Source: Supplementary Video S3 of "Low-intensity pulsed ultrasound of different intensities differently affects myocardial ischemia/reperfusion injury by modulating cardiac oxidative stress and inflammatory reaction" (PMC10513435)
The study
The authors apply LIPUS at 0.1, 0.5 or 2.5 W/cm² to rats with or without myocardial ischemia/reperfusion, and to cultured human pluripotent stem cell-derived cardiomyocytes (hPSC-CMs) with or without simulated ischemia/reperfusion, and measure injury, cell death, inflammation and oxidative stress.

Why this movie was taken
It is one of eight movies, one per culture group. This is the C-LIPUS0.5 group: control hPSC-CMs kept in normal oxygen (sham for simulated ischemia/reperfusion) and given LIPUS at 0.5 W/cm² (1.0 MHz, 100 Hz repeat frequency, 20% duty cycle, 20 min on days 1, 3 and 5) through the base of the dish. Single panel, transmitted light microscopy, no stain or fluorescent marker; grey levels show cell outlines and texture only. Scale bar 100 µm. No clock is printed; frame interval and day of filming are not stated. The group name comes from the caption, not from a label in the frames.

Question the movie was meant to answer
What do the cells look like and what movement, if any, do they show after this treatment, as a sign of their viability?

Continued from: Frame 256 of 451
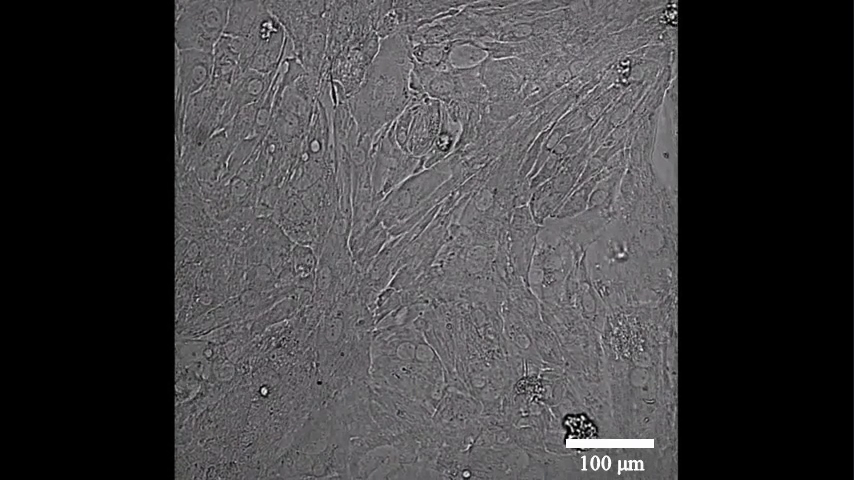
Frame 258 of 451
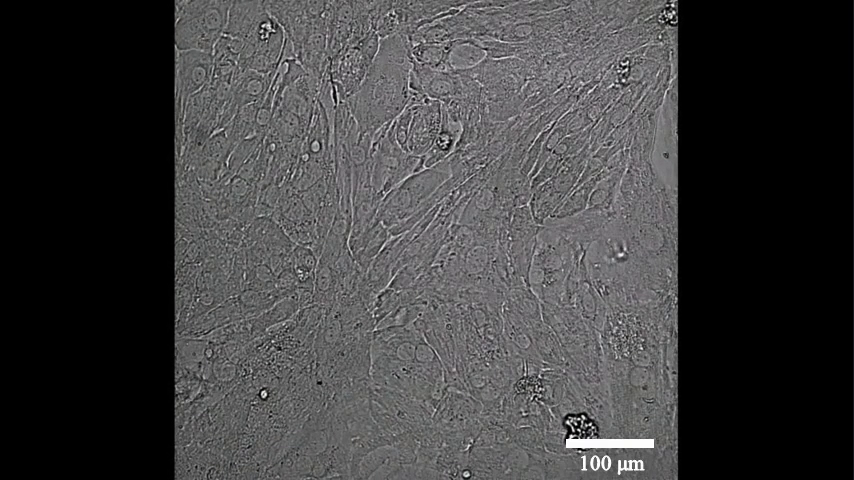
The left-hand myocytes relax, ending the beat that began at frame 249. The granules in the granular cell left of centre slide about 4 µm down, and the refractile body on the lower-left cells drops 3–4 µm, roughly to its resting place. The upper-left clump gives back about 2 µm. A dark speck near the refractile body does not move, so this is lengthening rather than drift. Calcium has probably fallen far enough for myosin to let go, with stretched neighbours and attachments supplying the recoil.

The clump beside the scale bar holds still, as expected if that margin had finished relaxing earlier. The folded cell's dark clump is still about a micrometre past its resting place, so not every region has settled. Most of the lower-left return takes two frames, so relaxation can be brisk, unless video compression delayed its first small steps.

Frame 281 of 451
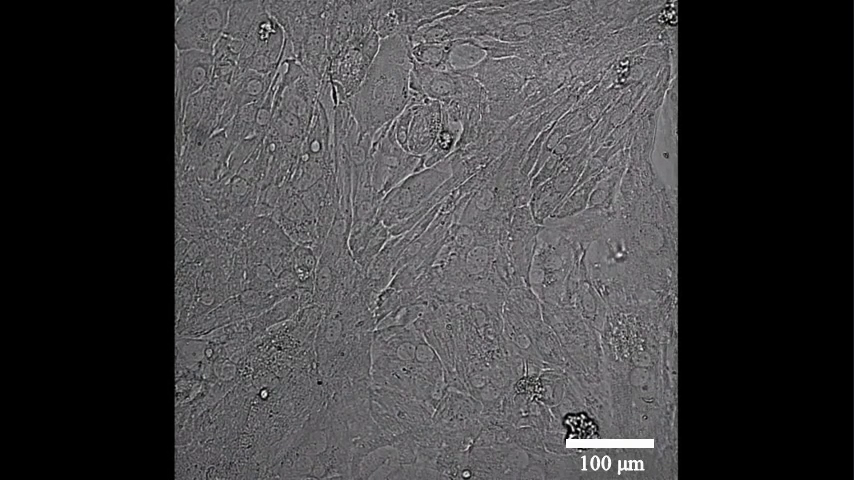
The myocytes rest for almost all of this interval. The refractile body on the lower-left cells, the upper-left clump and the folded cell have settled by about 267 and hold their places, and the elongated bundle neither shortens nor lengthens. The lower-left cells had essentially finished relaxing by frame 258, which supports a brisk end to that beat.

Just before the end, one small region stirs. At 279–281 the clump beside the scale bar shifts about a micrometre inward and the granular patch on the other side of the same margin moves nearly as far toward it, while the lower-left cells, the bundle and the central nuclei stay still. The tissue between them may be starting to shorten ahead of the rest of the sheet, which would make this margin an early or even independent site of firing. The movement is small enough that video compression could account for part of it.

Thirty-two frames have passed since the onset at 249, within the range of earlier intervals, so the next contraction is due around now. Cell borders and attachments remain intact, so the quiet looks like normal diastole rather than failure.

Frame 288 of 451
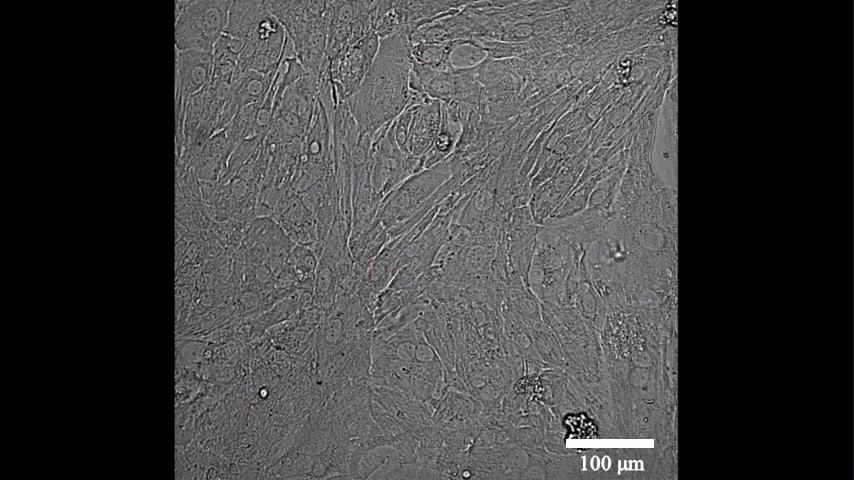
The sheet fires again and is already letting go by frame 288. The lower-left myocytes barely stir at 282. At 283 they have carried the refractile body about 4 µm upward; they reach about 5 µm by 286, and at 288 they are within about a micrometre of rest. This onset, 33–34 frames after the last, matches the predicted time.

The clump beside the scale bar is pulled inward, reaching about 7 µm at 286, and is back near rest at 288 without going outward. Inward pulls have now come at 78, 183 and 282–283, every third contraction, with outward pulls on the beats between. A cell group at this margin probably contributes on one beat in three. The elongated bundle buckles at 283–286 and is smooth again at 288, so its one-in-two pattern also continues, and this beat combines both groups as the one at 78 did.

At 288 the granular cell left of centre is already back, while the folded cell's clump is carried about 2.5 µm past rest, so neighbours are still recoiling unevenly. Different subharmonic patterns in separate regions would fit weakly coupled or slowly recovering groups following one pacemaker only on some beats.

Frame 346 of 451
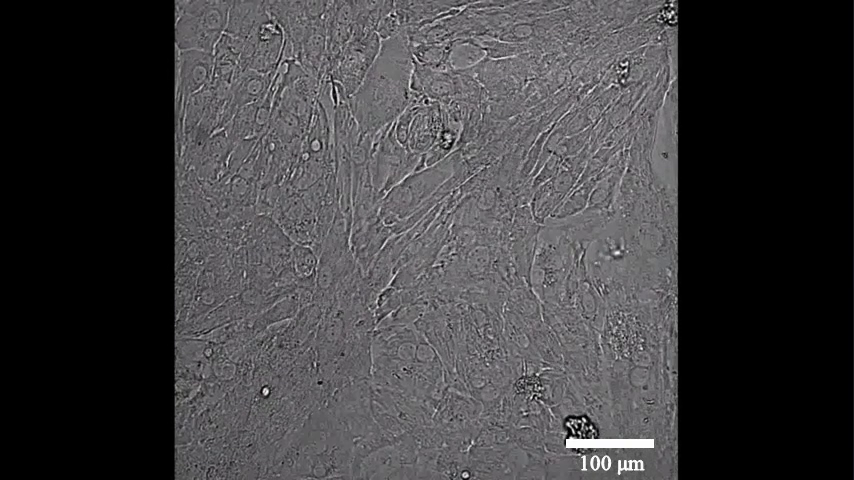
The sheet relaxes, completes one beat, rests and begins another at frame 346, at much the same pace. The refractile body on the lower-left myocytes is at rest at frames 298 and 307, drawn up about 4 µm in the contraction that starts at 315, resting again at 327 and 336, and pulled about 3 µm the same way at 346. The intervals of 32–33 and 31 frames lie within the earlier range of 30–36, so the pacemaking cells show no clear change of rate.

The beat at 315 spares the elongated bundle, which stays smooth, and pulls the clump beside the scale bar about 6 µm outward. At 346 the bundle is already beginning to crease and its nuclei blur, although the upper clumps and the folded cell have moved only about a micrometre. Those myocytes are therefore among the first to shorten on the beats they join, which argues against simple late arrival of the excitation. The clump beside the scale bar has moved about 2 µm outward.

Full recovery between these beats still fits effective calcium clearance, with no visible tearing or detachment.

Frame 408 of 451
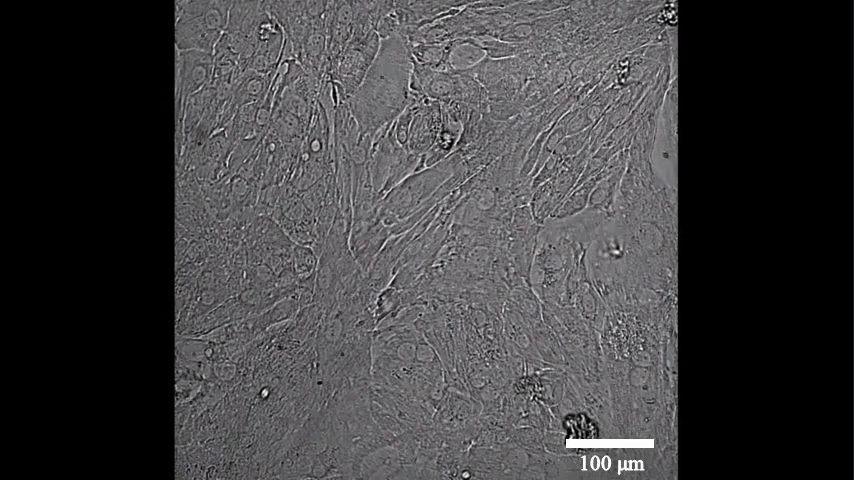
The myocytes relax from the frame-346 beat, contract once more and are starting another contraction at 408. The refractile body on the lower-left cells is almost back by frame 356, holds through 377, is drawn about 4 µm up at 378, and is back at rest by 393. At 408 it has moved a little over a micrometre up and inward while most clumps are still near rest, so this frame catches the first moments of a beat.

The contraction at 378 pulls the clump beside the scale bar about 5 µm inward and leaves the elongated bundle smooth. Both fit the earlier patterns: the margin's inward pull has come on the third, sixth, ninth and now twelfth beats, and the bundle misses the even ones. Such order suggests two cell groups that follow the same pacemaker at one beat in three and one in two, rather than random variation.

Onsets at 346, 378 and 408 are 32 and 30 frames apart, at the quicker end of the range but not beyond it. Repeated recovery, with borders still attached, implies continued calcium clearance and ATP supply.

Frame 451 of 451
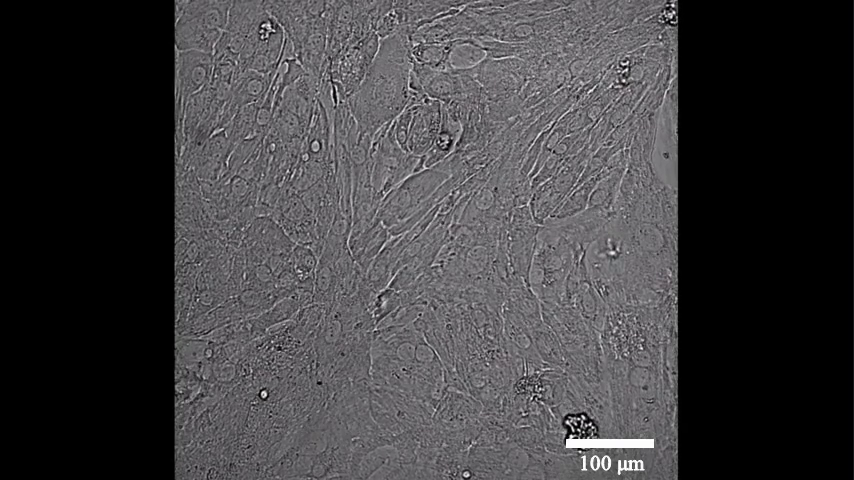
The myocytes complete the beat that was starting at frame 408, rest, contract once more and end the movie relaxed. By 412–415 the lower-left cells carry the refractile body about 5 µm above rest. It is back by 423, stays through 437, rides about 4 µm up from 438 and returns by 451. The granular cell left of centre is drawn up and released on both beats.

These last onsets lie 30 frames apart, as the first two did, so a lasting change of pace is not shown. The elongated bundle buckles in the first of these beats and stays smooth in the second, and the lower-left pull is again slightly larger when it joins. The clump beside the scale bar is pulled outward about 5 µm in both, as expected between its one-in-three inward beats. The final beat comes and goes within 14 frames, implying prompt calcium removal.

To the end, the sheet returns to the same layout without visible rounding, tearing or detachment. Repeated coordinated beating supports viable, electrically coupled cells, although regions that follow only some beats suggest coupling or calcium recovery is not uniform. Whether ultrasound helped, harmed or did nothing needs the untreated movies.

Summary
The myocytes work as a mechanically and probably electrically coupled sheet. In such cells an action potential admits calcium, the sarcoplasmic reticulum releases more, and myosin shortens the cell. SERCA and sodium-calcium exchange then clear calcium, and stretched neighbours and attachments restore length. The movie shows only the movement; calcium and voltage are inferred.

Fourteen contractions are seen, with onsets at frames 15, 45, 78, 114, 148, 183, 213, 249, 282–283, 315, 346, 378, 408 and 438. They are 30–36 frames apart, 32.5 on average, so the rhythm is fairly regular; compression can shift an onset by a few frames. The lower-left cells take part in every beat, moving 4–5 µm for about 8–12 frames. Other regions change from beat to beat: an elongated bundle buckles on every odd-numbered beat, and the margin by the scale-bar clump is pulled inward on every third. Frames 1, 77 and 451 show nearly the same resting layout, so the cells regain their length, without visible widespread rounding or detachment.

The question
The movie answers the descriptive question clearly: the cells form a spread, nearly continuous, attached sheet that contracts spontaneously and relaxes repeatedly. Frames 77–78, 151–153, 182–183 and 282–288 show movement best; frames 1 and 451 show preserved structure. This supports many living, energised, coupled myocytes.

It answers the viability question only partly. Still areas may hold non-myocytes, the granular clumps may be dead remnants, and no marker reports death or membrane integrity. Without a frame interval, beats per minute cannot be given. The untreated sham dish beats about every 34 frames in its own movie of equal length, so this treatment shows no obvious change in spacing if both were filmed alike. The 0.1 and 2.5 W/cm² dishes beat about every 37 and 19 frames, so dishes differ without a simple dose order. One dish each cannot show whether ultrasound helped, harmed or did nothing; that needs replicates and measured rate and force.

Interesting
First, the elongated bundle beside the broad, flat cell buckles on beats 1, 3, 5 and so on, and stays smooth on the even ones; the lower-left pull is also slightly larger on odd beats (about 5 against 4 µm). Two-to-one conduction into the bundle, or alternating calcium release, could do this. Alternating strong and weak contraction of individual cells is known in stem cell-derived cardiomyocytes given isoproterenol (PMC11666346). I am confident of the alternation, unsure of the cause. Calcium imaging of the bundle would show whether it fires on every beat.

Second, the margin by the scale-bar clump is pulled inward on the third, sixth, ninth and twelfth beats (78, 183, 282–283, 378) and outward on all others. Before the ninth it may have moved 1 µm ahead of the sheet. A local group following one beat in three, or a slow pacemaker locked to the main one, would fit. Confidence in the pattern is high, in the early start low. Voltage imaging at known frame rate would locate each beat's origin.

Third, the bright body over the broad, flat cell creeps roughly 17 µm toward the sheet's interior between frames 1 and 451 and changes shape, while the sheet's resting layout holds. It is probably loosely attached or floating debris, so its stillness during beats says little about the cell below. I am confident of the drift, not the identity. Focal stacks, a death dye and troponin staining would identify both the body and the cell.

